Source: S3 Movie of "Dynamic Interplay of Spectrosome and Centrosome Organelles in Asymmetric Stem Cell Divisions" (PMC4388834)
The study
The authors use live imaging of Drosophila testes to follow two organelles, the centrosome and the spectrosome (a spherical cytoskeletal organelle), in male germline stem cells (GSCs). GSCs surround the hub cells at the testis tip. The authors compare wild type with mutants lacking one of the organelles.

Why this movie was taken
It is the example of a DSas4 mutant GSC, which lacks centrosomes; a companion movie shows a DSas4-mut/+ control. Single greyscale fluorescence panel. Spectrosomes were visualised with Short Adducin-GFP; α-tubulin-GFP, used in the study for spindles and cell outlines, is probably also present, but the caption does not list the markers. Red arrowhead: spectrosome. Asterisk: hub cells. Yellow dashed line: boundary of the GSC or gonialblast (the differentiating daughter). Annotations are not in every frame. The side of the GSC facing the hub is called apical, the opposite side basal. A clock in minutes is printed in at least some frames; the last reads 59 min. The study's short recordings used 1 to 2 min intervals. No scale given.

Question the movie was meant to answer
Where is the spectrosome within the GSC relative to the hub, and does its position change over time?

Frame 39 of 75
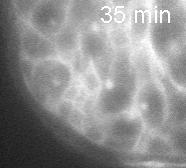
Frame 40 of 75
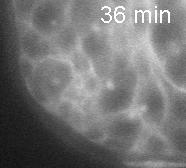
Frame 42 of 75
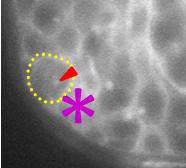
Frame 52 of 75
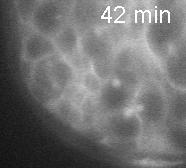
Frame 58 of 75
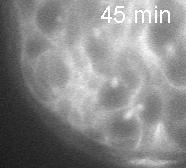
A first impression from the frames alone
The GSC's weak mitotic band grows out of the spectrosome, as if this organelle marks one acentrosomal spindle pole. At 38 min the spectrosome sharpens beside a faint curved arc. By 40 min a weak band runs from that place away from the hub, and it lasts to 43 min. The later cleavage separates the daughters along roughly the same axis, so the division axis was apparently set several minutes before furrowing. This suggests a microtubule cap or focus forming at the spectrosome first and becoming a pole, which would let an apical spectrosome orient division when centrosomes are missing. The band is faint, and the tubulin marker is only probable. In DSas-4 mutant female GSCs, a spectrosome-associated pole is reported (PMC1971134), so the novelty here would be the male cell and the live order of events.

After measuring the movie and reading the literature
Centrosome-free stem cell's spindle ends at its spectrosome
In one fly testis stem cell lacking centrosomes, a faint spindle-like band has one end on the spectrosome and points roughly along the coming division, but this single film cannot show that the spectrosome makes or orients the spindle.

What this film cannot test comes first: where the microtubules start, whether contact holds in depth, and whether the division needs the spectrosome. It is one cell, one channel, with no chromatin marker. The only check on order that could be run leaned against the first reader.

Without centrosomes, most male germline stem cells in the paper still divide oriented to the hub, and the authors suggest that the spectrosome helps. The first reader saw a weak band growing from this organelle and read it as a pole in the making.

The band is real in this cell. In 4 of 4 distinct clean frames at 40-43 min its score (9.5-17.0) exceeds all 180 earlier values (maximum 8.4) and every direction more than 40 degrees away. One end is on the spectrosome, the axis roughly matches the later daughters, and the spectrosome moves hubward as the band lengthens while a neighbour shifts slightly the other way. Fig 2B shows this cell at 40 min as metaphase and 43 min as anaphase. A neighbouring cell forms a bright spindle in the same channel. I take the band as the spindle, with the spectrosome at or beside one pole in projection.

The order is weaker. Visible extent goes 8, 15, 13, 16, 23 px at 37-41 min. But scores up to 39 min lie within the null, the spectrosome does not sharpen at 38 min, and two foci are present at 39 min, as in a short bipolar spindle. The clearest lengthening falls between metaphase and anaphase. By one measure there is also signal hubward of the spectrosome at 41-44 min, and by eye the final nuclei are about 20 degrees off the band. Stacks were overlaid for analysis, so contact may be projection. Assembly near chromosomes, with one pole captured later, explains the film better; it fits male meiosis (PMC4042853) and spermatogonia (PMC3592921).

It repeats in 0 of 3 other movies, untestably: S1 is too noisy, S2 shows no clear spindle though its scores reach 8.5, and S6 was judged by eye. The paper's own counts do not favour simple orientation: the spectrosome was apical in 3 of 4 misoriented divisions and 13 of 24 oriented ones.

The nearest result is female: 13 of 13 DSas-4 stem cells had a pole at the spectrosome (PMC1971134). What remains new is one faint live male example. That the spectrosome seeds the pole and sets the axis is untested; I give it about 10%.

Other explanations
1. The spectrosome nucleates or focuses microtubules first and becomes the pole (first reader). For: extent rises from 8 to 23 px over 37-41 min; no hub-side extension at 37-40 min. Against: two foci at 39 min; 37-39 min scores inside the null range; no spectrosome sharpening; the clearest lengthening, 40-41 min, comes between the authors' metaphase and anaphase. About 10%.
2. Spindle assembles near chromatin; the spectrosome is captured at, or carried with, one pole. For: acentrosomal male meiotic spindles form near chromatin and kinetochores (PMC4042853); wild-type Fig 3 spindle meets a basal spectrosome; two foci at 39 min. Against: no chromatin marker here, and spermatocytes are another cell type. About 50%; this is one mechanism for the best explanation.
3. A spindle already present comes into focus or out of haze, so the order is optical. For: brightness jumps elsewhere in the file; dim cell. Against: frames 45-48 have steady exposure and a steady neighbour. About 20% as cause of the apparent growth; compatible with 2.
4. Cytoplasm between overlapping compartments, not a spindle. For: low contrast, no depth. Against: limited to labelled metaphase-anaphase and aligned with cleavage. About 15%.
5. Stretched Adducin-GFP rather than tubulin. One GFP channel cannot exclude it; the spectrosome stays compact. About 5%.

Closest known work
Nearest: PMC1971134 (passages read): fixed female DSas-4 GSCs, one acentrosomal pole at the spectrosome in 13/13 (wild type 12/12). Same relation; left as new here is only one live male example, with faint signal.
PMC4388834 (source, read): proposes spectrosome-pole interaction in male DSas4 GSCs; prints the band unmarked; no order.
PMC8489027 (passages read): live female GSCs; anterior centrosome adjacent to spectrosome at mitosis onset. Differs: centrosomes present, female.
PMC3592921 (passages read): male spectrosome cited at the distal pole; in spermatogonia one pole reaches the fusome after bipolar organisation. Favours capture; centrosomes present.
PMC4042853 (passages read): acentrosomal microtubules near chromatin in asl spermatocytes.
PMC2930853 (passages read): centrosome and spindle orientation in male GSCs; the passages found say nothing on spectrosome-pole contact.
PMC7612008 (abstract opening only): Shot recruits Patronin to the female fusome.
PMC3230739 (tried, not in the open collection): probable reference 23; may contain fixed DSas4 male spindles, so a gap remains.

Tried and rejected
Straight-line ridge score: disturbed by drawn marks and by curvature (0.9 at 39 min), replaced by a curvature-tolerant score with an earlier-frames null. Frames 42, 49, 55 rejected as independent time points. Spectrosome sharpening at 38 min rejected. S1 and S2 ridge scores rejected as comparison: same score reaches 11.4 (S1) and 8.5 (S2) without a visible spindle, and the S2 tracker wanders (y 77-94), so it may not always be on the spectrosome. Drift rejected as cause of spectrosome motion after 37 min. Growth from the spectrosome not accepted as an order of events.

